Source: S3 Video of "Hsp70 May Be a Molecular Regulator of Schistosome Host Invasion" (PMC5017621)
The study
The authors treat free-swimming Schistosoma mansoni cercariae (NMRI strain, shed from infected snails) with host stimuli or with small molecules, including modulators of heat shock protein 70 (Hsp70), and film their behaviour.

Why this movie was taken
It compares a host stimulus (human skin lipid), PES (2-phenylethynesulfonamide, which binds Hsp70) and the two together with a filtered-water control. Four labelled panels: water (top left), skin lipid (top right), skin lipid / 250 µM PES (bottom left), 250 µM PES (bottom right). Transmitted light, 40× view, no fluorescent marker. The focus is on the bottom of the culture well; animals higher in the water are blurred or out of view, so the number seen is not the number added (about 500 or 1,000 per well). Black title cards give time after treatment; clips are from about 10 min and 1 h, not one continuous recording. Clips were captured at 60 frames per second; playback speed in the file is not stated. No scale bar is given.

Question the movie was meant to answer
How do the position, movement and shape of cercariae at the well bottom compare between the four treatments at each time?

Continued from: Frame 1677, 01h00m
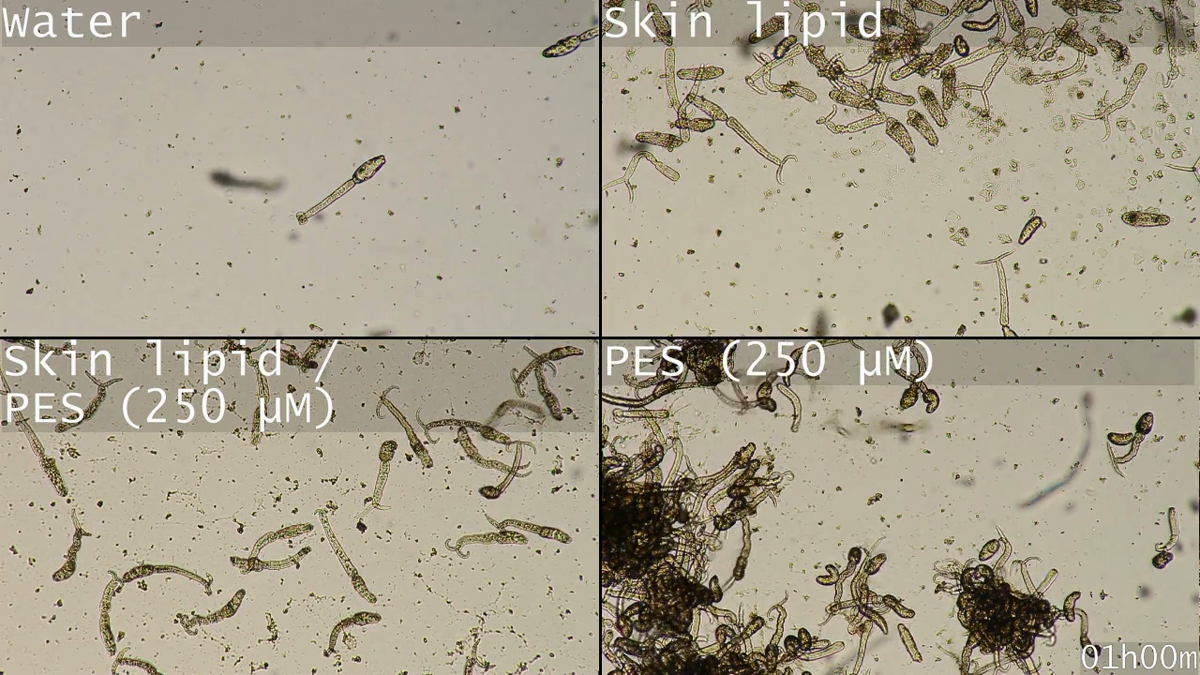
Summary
The cercaria is a non-feeding larva that rests and swims in bouts to save glycogen, then attaches and sheds its tail when it senses skin lipid. At 10 minutes, water larvae kept the straight, tailed form, resting between bursts with an occasional slow body contraction. Lipid larvae lay coiled in tangles that bent but stayed put, while others still swam past or paused above. Larvae given lipid plus PES had also settled, bending in place. PES-alone larvae stayed separate and lashed their tails near the bottom.

By 1 hour, water larvae were unchanged. Many lipid larvae were tailless bodies beside loose tails, which fits early transformation; most of these bodies were granular and motionless, but a few dark-edged ones still stretched and bent. Larvae with both agents lay scattered, mobile and tailed. PES-alone larvae had massed into dense mats, with heads or tails projecting and still working, and some had lost their tails, their bodies still contracting. Sticky gland secretion, suckers or tangling could hold the mats. The intervening 50 minutes were not filmed, and no detachment was seen.

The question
The movie answers partly. The first 10-minute panels show few, straight larvae at the bottom in water, but many bent or contracted larvae in the other wells, tangled under lipid and most restless under PES alone. The 1-hour panels separate all four: resting tailed larvae in water, many tailless and mostly still bodies with lipid, scattered tailed larvae with both, and active mats with some tailless bodies under PES. Lipid and PES each favour bottom gathering and each is followed by tail loss, most widespread under lipid; the two together show none in this field. Single fields, uncertain loading and larvae out of focus prevent firm counts. PES may have other targets, so Hsp70's role is not shown.

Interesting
First, lipid and PES seem to oppose each other: each alone is followed by tail loss, yet together they leave larvae tailed at 1 hour. PES may block lipid signalling while lipid calms PES irritation, or lipid may take up PES. In the paper's S9 video, PES-treated larvae are mostly tailless by 2 hours, so the combination may only delay shedding. I am moderately sure of the pattern, not the cause. Dose series, measured free PES, sequential addition with washing and later time points would test it.

Second, tail loss has different outcomes. Most lipid bodies are granular and still, whereas PES bodies keep contracting. Larvae that shed the glycocalyx become open to osmotic stress (PMC3166049), so lipid larvae may have transformed further and suffered in fresh water. I am fairly sure of the movement difference, unsure of the cause. A viability dye and transfer to isotonic medium would test it.

Third, under PES a body can ball up while its tail hardly moves, or a tail can lash while the head stays nearly fixed. Body and tail muscles may have separable control; a resting water larva also shortened its body with a still tail, so this need not be a PES effect. I have moderate confidence; high-speed tracking and recordings from separated bodies and tails would test it.

